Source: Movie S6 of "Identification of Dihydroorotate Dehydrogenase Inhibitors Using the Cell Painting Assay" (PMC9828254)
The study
The authors use the Cell Painting assay, which compares morphological fingerprints of treated cells, to look for small molecules that act on de novo pyrimidine biosynthesis, including the enzyme DHODH. They follow up candidates with growth and enzyme assays.

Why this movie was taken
It belongs to a growth test in which cells receive a compound with or without uridine, a nucleoside that cells can use to make pyrimidines without the de novo pathway. Here HCT116 cells are treated with 10 µM compound 2, an in-house candidate, plus 100 µM uridine. Companion movies show DMSO, brequinar (a known DHODH inhibitor) and another candidate. Single greyscale IncuCyte panel, no fluorescent marker. Printed clock runs from day 0, 0:00 to day 3, 1:00; the methods state imaging every 2 h for 96 h. Scale bar 300 µm; field 1.70 x 1.27 mm.

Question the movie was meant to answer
How does the area covered by cells change over time when compound 2 and uridine are both present?

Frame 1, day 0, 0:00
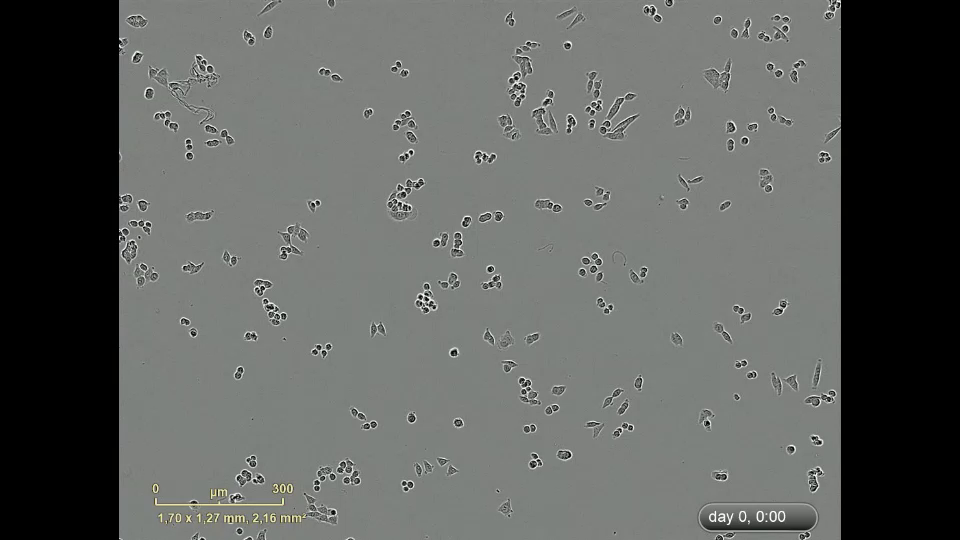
HCT116 cells are human colon carcinoma epithelial cells that attach to the plastic, spread, divide roughly once a day in standard culture, and stay together as islands that merge into a sheet. Each division needs pyrimidines for DNA, RNA, and the UDP-sugars and CDP-lipids used in glycosylation and membranes. Cells build these de novo to UMP, with mitochondrial DHODH oxidising dihydroorotate to orotate and passing electrons to ubiquinone. They can also import uridine and phosphorylate it to UMP by uridine-cytidine kinase, bypassing DHODH. If compound 2 restrains growth only by blocking this pathway, the added uridine should let the cells keep expanding; poor growth despite uridine would suggest another toxicity or incomplete rescue, and judging this needs the compound-alone and DMSO movies.

At the start the population is sparse, covering about a tenth of the surface, so space does not yet limit growth. Many cells are still compact and rounded, singly or in pairs and small clumps, while others have flattened into angular or spindle shapes. So many rounded cells probably reflect incomplete spreading after seeding rather than mitosis, though some pairs could be recent daughters. This frame cannot yet show a drug effect, and widespread fragmentation is absent.

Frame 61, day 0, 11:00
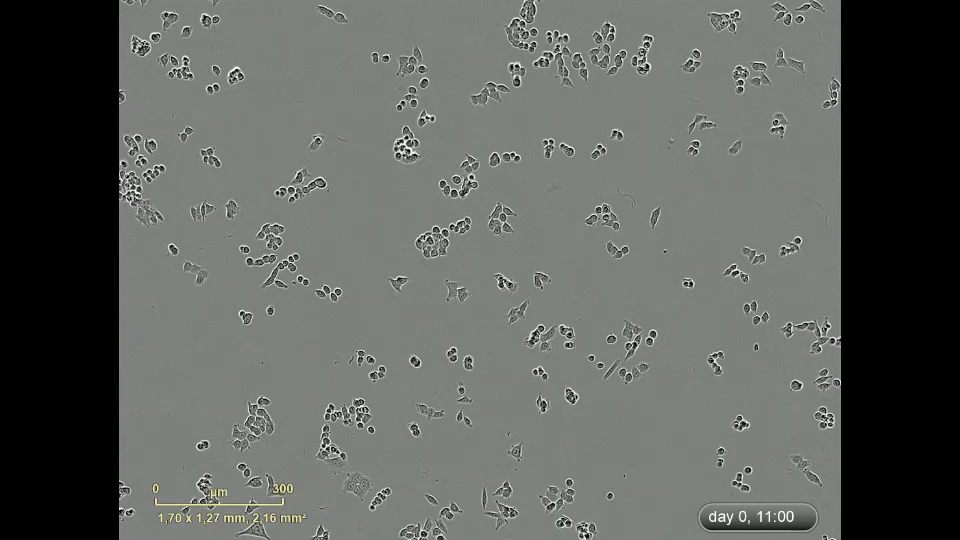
The HCT116 cells are still attaching and building small islands, and some have probably begun to divide. Spreading comes first: within two to four hours a compact ball of cells near the centre loosens into a broader rosette, and a neighbouring trio becomes a flat, angular group, as expected when integrin adhesions and actin-driven protrusions pull cells onto the plastic. Between 5:00 and 8:00 an isolated pair below the centre becomes a tight foursome, which starts to flatten by 9:00. Around 9:00 to 11:00 another isolated pair is likewise replaced by about four smaller rounded cells. Both sequences fit division of two sister cells close together, although no mitosis is resolved. Coverage rises from roughly a tenth to about 15%, and the field drifts, so cells at its edges are not a reliable count.

Many cells remain round at 11 hours, so slow spreading after seeding cannot be the whole explanation; mitosis, fresh daughters and weak adhesion probably contribute. There is no widespread death. This is early for a verdict on rescue, because cells can finish a cycle on existing nucleotide pools and RNA turnover even when DHODH is blocked.

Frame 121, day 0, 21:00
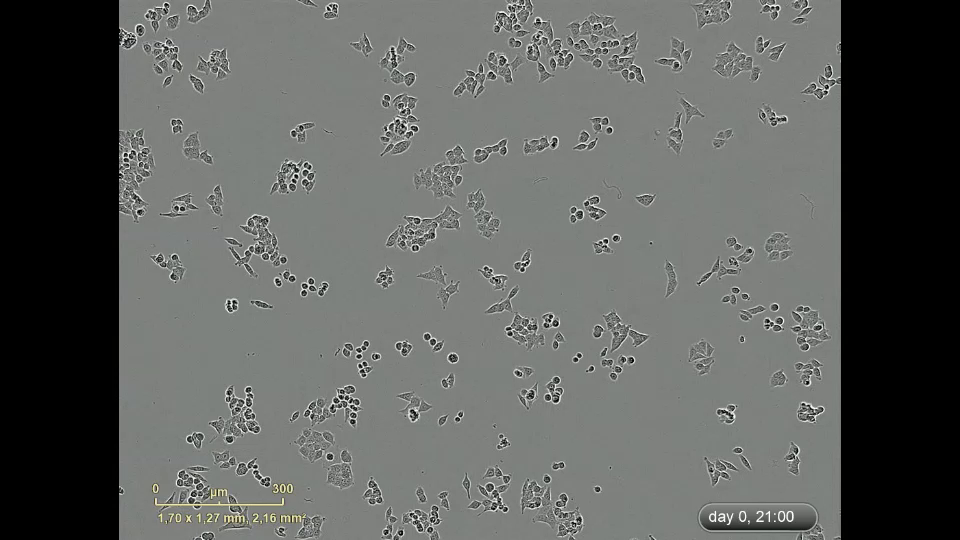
The HCT116 cells are now cycling as well as spreading, and the sparse population is becoming a set of islands. Near the centre, two or three flat, angular cells give way at 14:00 to tight rounded doublets, which start to flatten by 16:00 and are spread again by 17:00 to 18:00. That sequence fits mitotic rounding, cytokinesis and re-adhesion of daughters, though no metaphase or furrow is resolved. A neighbouring flat group rounds up at 12:00 to 13:00 and has spread again as two islands by about 17:00, perhaps because related cells divide close together in time. This supports division as one source of the rounded cells noted earlier.

Rounded chains and clumps beside them flatten into continuous islands, probably as cell-substrate and cadherin contacts strengthen, so the rise in coverage, from about 15% to just over 20%, mixes new cells with larger footprints. Some clumps stay rounded, but there is no widespread death. Compound 2 with uridine therefore permits growth so far; whether uridine is what permits it, these cells alone cannot show.

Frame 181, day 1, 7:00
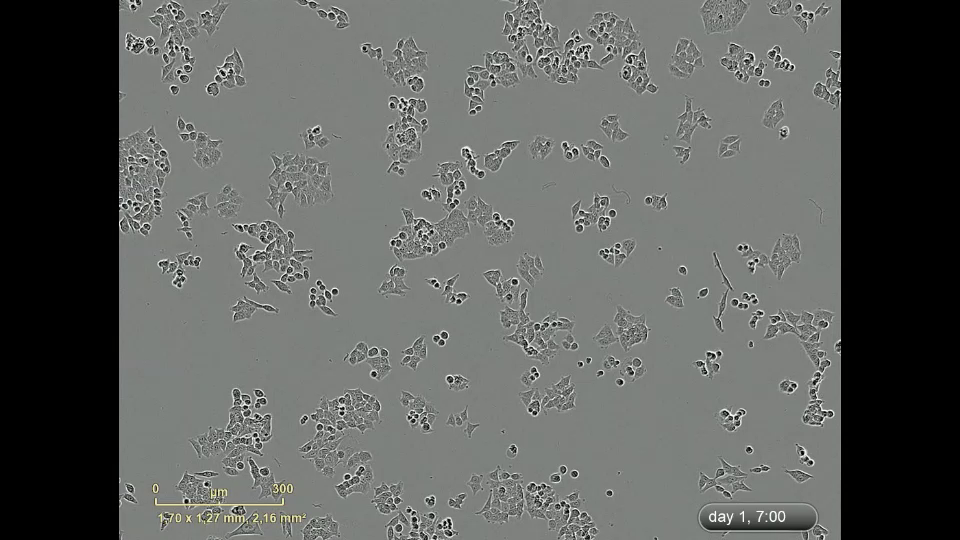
The HCT116 cells keep cycling past the first day, and the islands enlarge and begin to join. In the centre, a broad flat island stays spread until about 2:00, then breaks up into rounded cells and short chains that persist at 7:00, which fits several related cells dividing within a few hours. A small group just beyond it rounds up by midnight, and one half of it is a flat rosette again at 7:00, so rounding remains reversible rather than a step toward death. The star-shaped daughter groups that rounded near 14:00 stay flat until about 3:00. Then a doublet appears between their arms at 4:00, another cell rounds at 5:00 and is replaced by several small round cells at 6:00, and the last arm rounds into a doublet at 7:00. If so, they are dividing again after about 14 to 17 hours, a brisk cycle that argues against a shortage of DNA precursors.

Elsewhere a rounded clump has spread into a wide sheet, and neighbouring islands now touch. Continued growth this late, when blocked synthesis should be draining pyrimidine pools, is what uridine salvage would allow, but a weak compound would look the same.

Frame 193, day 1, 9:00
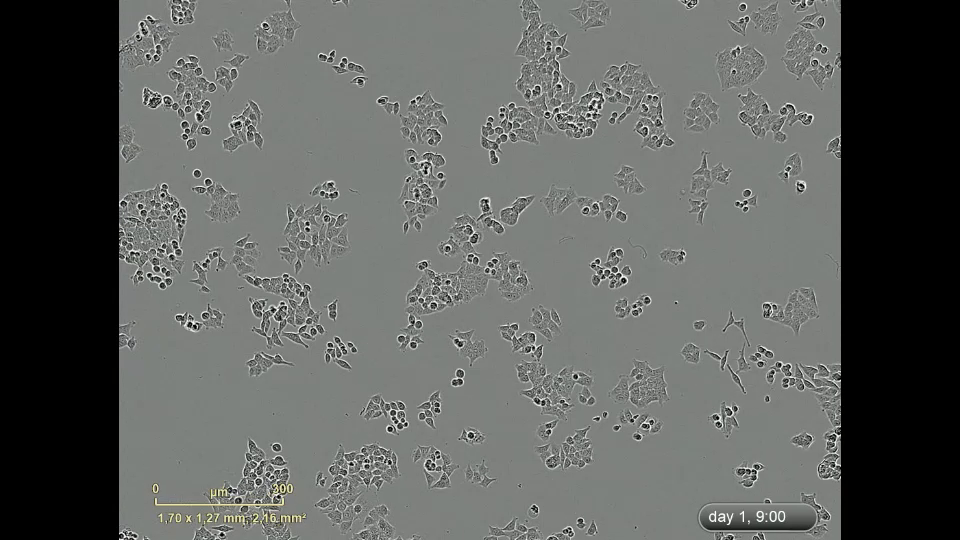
Neighbouring HCT116 islands are at opposite phases of rounding and spreading, so the population is still cycling without much net gain in coverage in these two hours. In the middle of the field, a loose group mixing angular and round cells pulls in and is a tight cluster of round cells by 9:00. The small island just below it stays mixed, keeping a row of round cells beside a flat angular patch. Mitotic rounding and fresh daughters probably explain part of this. But so many cells of one group rounding together also suggests that they could lose adhesion or contract as a group, and no furrow is resolved.

Re-spreading is quick: a spindle cell with rounded companions becomes a flat, angular sheet within about an hour, and a compact rosette widens until it touches the adjacent trio as that begins to flatten. Such fast re-adhesion argues against general toxicity. The field also jumps between the last two time points, so islands newly in view are not growth.

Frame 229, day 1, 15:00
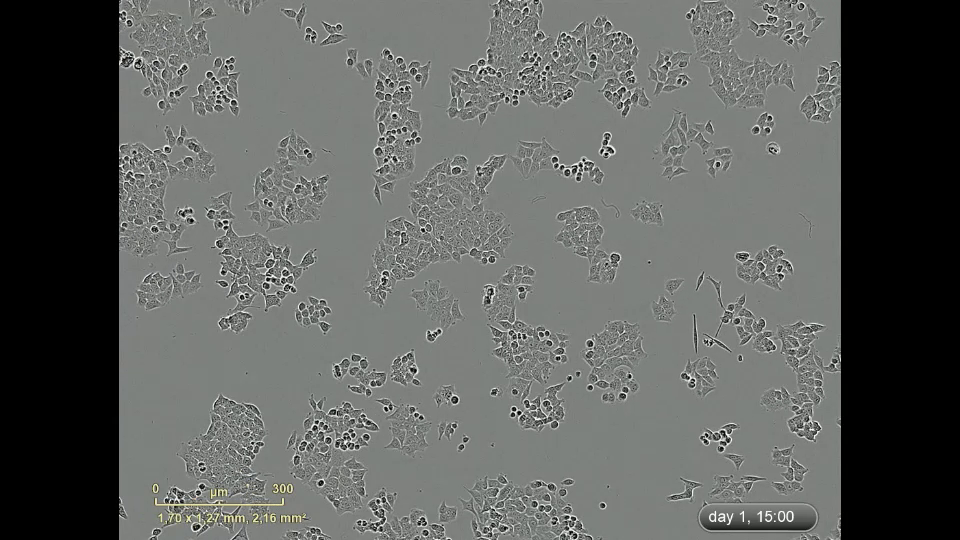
The HCT116 cells turn the rounding of the last interval into larger epithelial sheets, so coverage now climbs again, from about 31% to 40%. The tight round cluster in mid-field and the partly rounded island below it flatten into rosettes over about four hours and touch by 15:00. That recovery weakens the earlier suggestion of lasting group loss of adhesion and favours mitosis followed by daughters re-spreading.

A broad flat island left of centre shows the whole cycle: its cells round up along the margin by 11:00, lie as rounded doublets and short chains at 12:00 to 13:00, then flatten and fuse with the small clump above by 15:00. In the centre, a compact chain spreads onto the neighbouring island by 13:00, and the two become one sheet, probably sealed by cadherin contacts.

A few needle-thin cells stay outside the islands, perhaps a less cohesive variant. Field shifts after 13:00 make edge counts unreliable. With compound 2 and uridine, expansion continues without widespread death.

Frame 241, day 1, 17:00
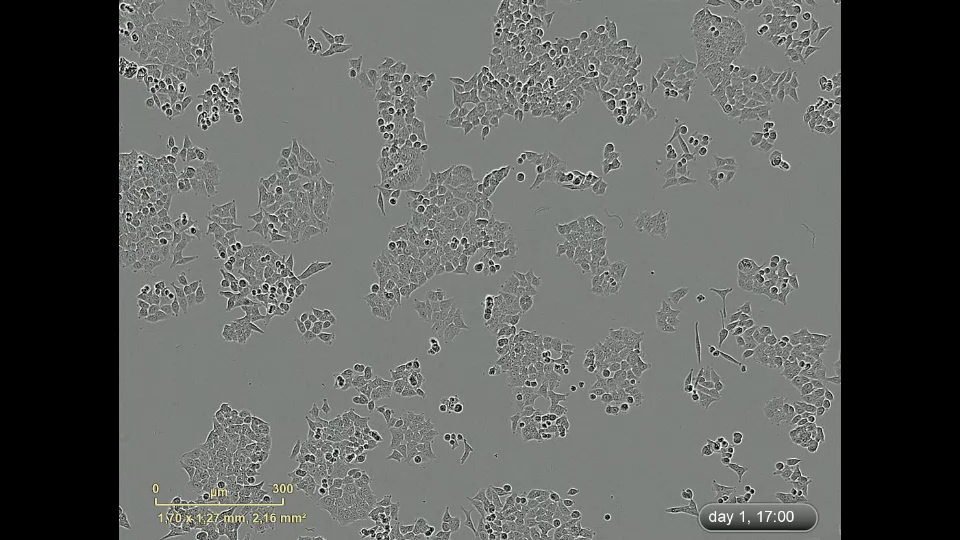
The HCT116 cells keep dividing, now inside the sheets as well as at their edges, so crowding is not yet stopping the cycle. The large central sheet is mostly flat at 15:00. By 16:00 rounded doublets appear within it and near its lower margin, and more round cells lie there at 17:00, which fits scattered mitoses and fresh daughters, though no furrow is resolved.

Outside it, neighbours trade phases again: a flat angular group above the sheet begins rounding while the bead-like chain beside it stretches out and the dark trio beyond flattens. A star-shaped group farther right rounds up too. Two small islands near the needle-thin cells spread into contact and join. Coverage rises from about 40% to 44%, roughly two percentage points an hour and faster than in the previous interval.

One dark row of round cells on the flank of a small island below the central sheet stays unchanged throughout. That is long for normal mitosis, so these cells are perhaps poorly attached, arrested or dying, but such cells are few. Growth with compound 2 plus uridine continues.

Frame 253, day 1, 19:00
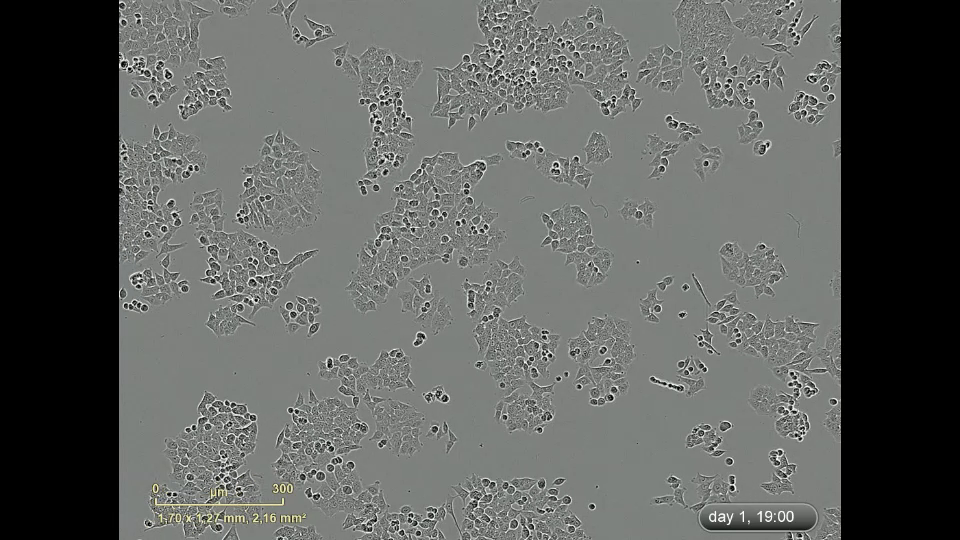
The HCT116 islands are still trading phases, and rounding and spreading now occur side by side within one island. In the column above the central sheet, the flat lower end gains round cells by 18:00, while the cells at its upper end flatten by 19:00. This asynchrony fits related cells dividing at slightly different times better than a toxic effect, which would probably not reverse locally.

The oval island on the left, almost entirely flat at first, gains paired and clustered round cells along one margin by 19:00, probably mitoses and new daughters, though no furrow is resolved. Just below it, a crowded patch settles into a more continuous sheet that includes the base of a spindle-shaped neighbour.

The dark round row on the small island's flank persists, still suggesting a few poorly attached or arrested cells. Needle-thin cells elsewhere change shape and place too fast to follow. Coverage reaches about 47%, still gaining nearly two percentage points an hour despite the many rounded cells, so growth continues with compound 2 plus uridine.

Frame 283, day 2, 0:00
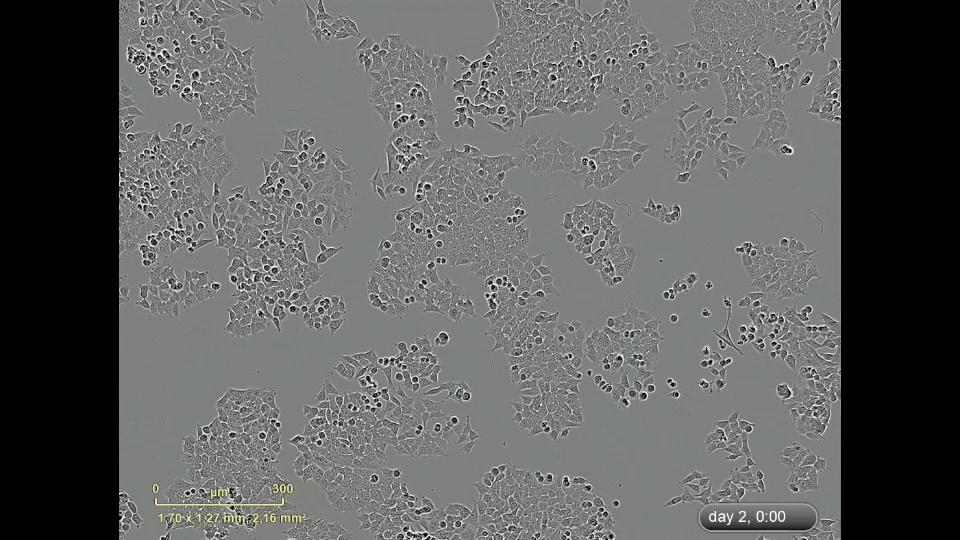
The HCT116 cells fuse islands into sheets while still dividing, so coverage climbs from about 47% to 58% over these five hours. On the left, the oval island, the crowded patch below it and the small patch between them spread into contact and are continuous by 23:00, as expected when protruding margins meet and cadherin junctions form. The oval island's lower margin flattens by then, while round cells and doublets gather toward its upper end, probably another set of mitoses and daughters, though no furrow is resolved. Beside the crowded patch, a small island loosens into round cells and chains at 21:00 to 22:00 and is compact and flat again by 23:00.

The central sheet becomes mostly flat and joins the islands above and below it. The paired mid-field island does the opposite: flat at 19:00, its cells round up almost together from 20:00 to 23:00, about 13 hours after its upper part last did so, and begin to flatten at midnight. The dark round row on the flank below the central sheet shortens by 22:00 but persists, then fresh round cells gather around it. So at least some of those cells are probably arrested or poorly attached. A separate bead-like chain near the needle-thin cells breaks up by 23:00.

At two days, growth with compound 2 plus uridine shows no plateau. Uridine salvage could sustain this, but the compound-alone movie must show whether it is needed.

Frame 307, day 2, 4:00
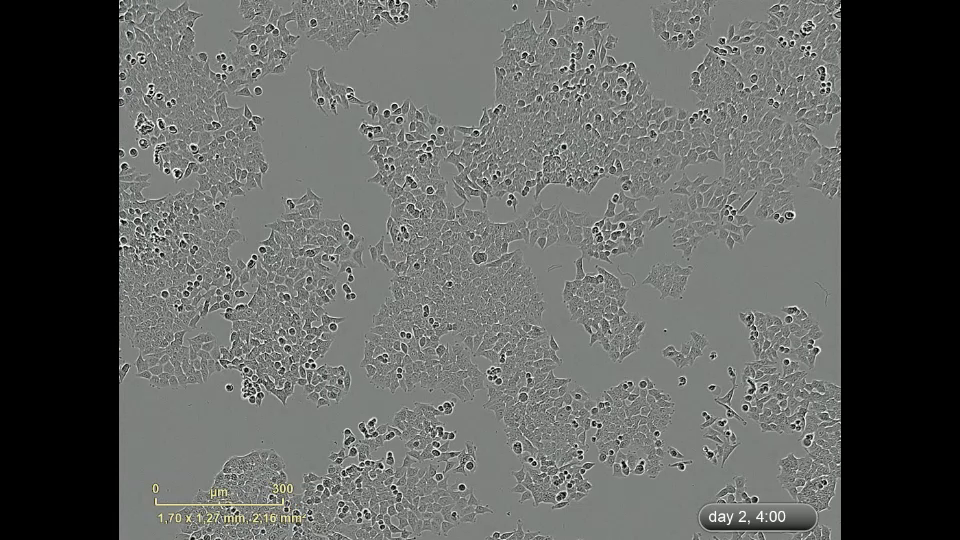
The HCT116 cells re-spread and join more sheets over these four hours while other groups round up, so expansion continues at an unsynchronised pace and coverage reaches about two-thirds. On the left, the round cells at the upper end of the oval island largely flatten by 3:00, which supports the earlier reading of them as mitoses and new daughters. By 4:00, doublets sit along its right margin instead, and its lower tip remains rounded. The large sheet beside it spreads down onto a small island, closing the gap between them by 2:00.

The mid-field island, which had rounded up as a group, becomes a flat polygonal sheet again by 4:00, so that collective rounding was reversible, as expected of divisions. Within the central sheet an unusually large flat cell rounds up at 1:00, lies as four round bodies at 2:00, and is a single lobed mass at 3:00 to 4:00. That is perhaps a polyploid cell whose multipolar division failed.

One clump in the upper-left sheet stays round throughout, longer than mitosis should last, so some cells there may be piled up or dying. The field jumps after 3:00, making edge counts unreliable, but the tracked islands show no growth arrest with compound 2 plus uridine.

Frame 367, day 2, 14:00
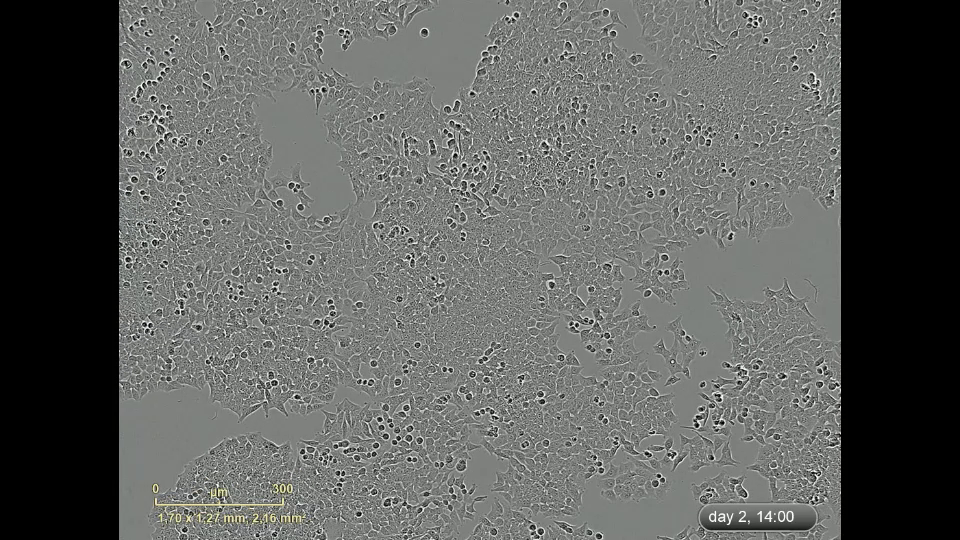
The HCT116 cells go from separate sheets to one nearly continuous epithelium over these ten hours, as divisions add cells and free margins spread until they meet; coverage rises from about two-thirds to 86%. On the left, the doublets on the oval island's right margin become a larger round cluster by 5:00, then flatten into spiky protruding cells by 7:00 to 9:00, which supports mitosis and re-spreading daughters. That margin reaches the central sheet by about 12:00. A cell-free hole on the island's other side closes by about 13:00, and the mid-field island bridges to the central sheet by 11:00, probably with cadherin junctions sealing these contacts.

Bursts of rounding continue inside the merged sheet. The former mid-field island rounds up again at 12:00 to 13:00, about 14 to 15 hours after its last episode, and so does a large patch where the column meets the central sheet, briefly reopening small spaces between cells. The clump in the upper-left sheet loosens, but new round groups and doublets keep appearing near it, which fits repeated division better than mass death.

So cells probably still divide despite tighter packing. From here, lack of free surface will slow coverage even if proliferation continues, so a plateau would not by itself show failed uridine rescue.

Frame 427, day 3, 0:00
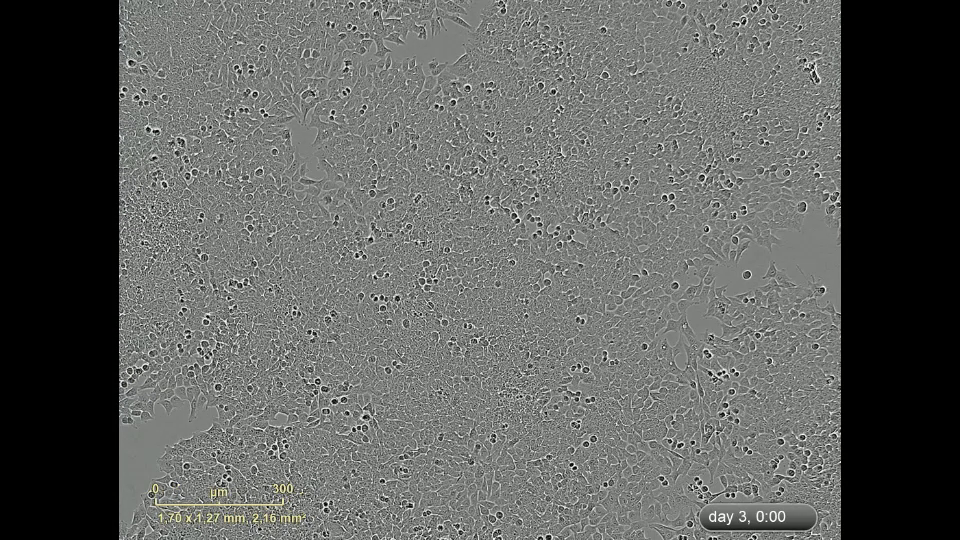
The HCT116 epithelium fills most of its remaining free surface over these ten hours, leaving only small gaps, so coverage is now limited by space. The gap in the upper-left sheet narrows steadily to a slit. Star-shaped cells protrude into it from its lower flank by 15:00, round cells sit there at 22:00, and flat cells span its lower end by 0:00. Closure therefore probably combines actin-driven spreading with new cells pushing from behind. The lower-left island fuses with the sheet above it, and the right-hand island joins the centre, with stretched cells along that seam.

Division probably continues under crowding: a burst of round cells and doublets at the lower-left sheet margin at 19:00 disperses by 22:00, and others appear elsewhere. The far-left sheet becomes finely textured, probably from tighter packing, though debris could contribute. Compound 2 with uridine has permitted near-confluence; whether uridine was required still needs the compound-alone comparison.

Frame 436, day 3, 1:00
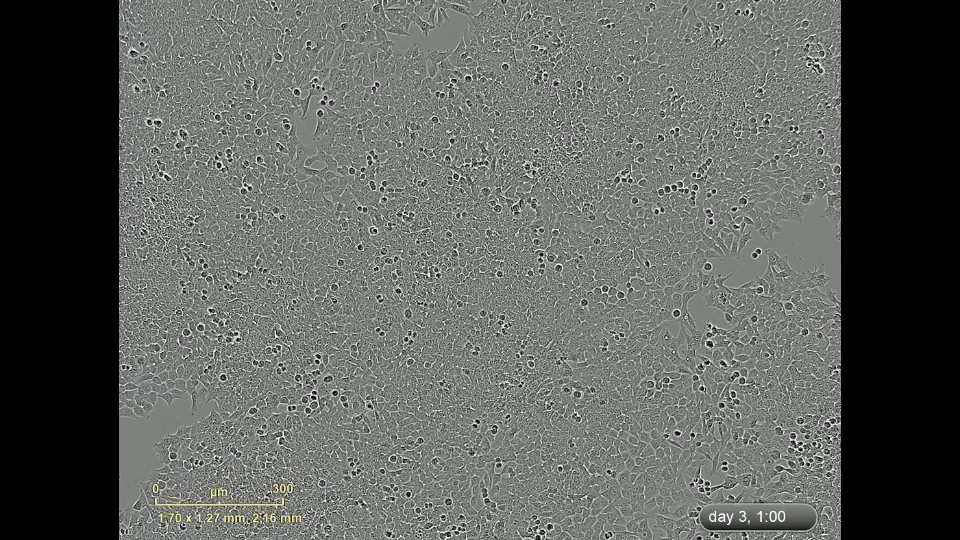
The HCT116 epithelium is still turning over cells at near-confluence, with almost no change in coverage over this final hour. Round cells along the lower-left free margin flatten into polygonal neighbours, as expected of daughters re-adhering, while many cells round up in the lower-right sheet and a small group does so right of centre. These local, opposite changes favour continued asynchronous division, although no furrow is resolved and some round cells may be dying or squeezed out by crowding. In the right-hand gap, a doublet now lies near where a single round cell sat, perhaps its two daughters, but loosely attached cells can drift.

The remaining gaps persist, and the small hole near the lower-left margin narrows as round cells gather beside it.

Over 73 hours, compound 2 with uridine has therefore allowed a sparse population to become nearly confluent, which argues against strong toxicity independent of pyrimidine supply. Uridine salvage could explain this, but so could a weak compound; the compound-alone and DMSO movies must separate them.

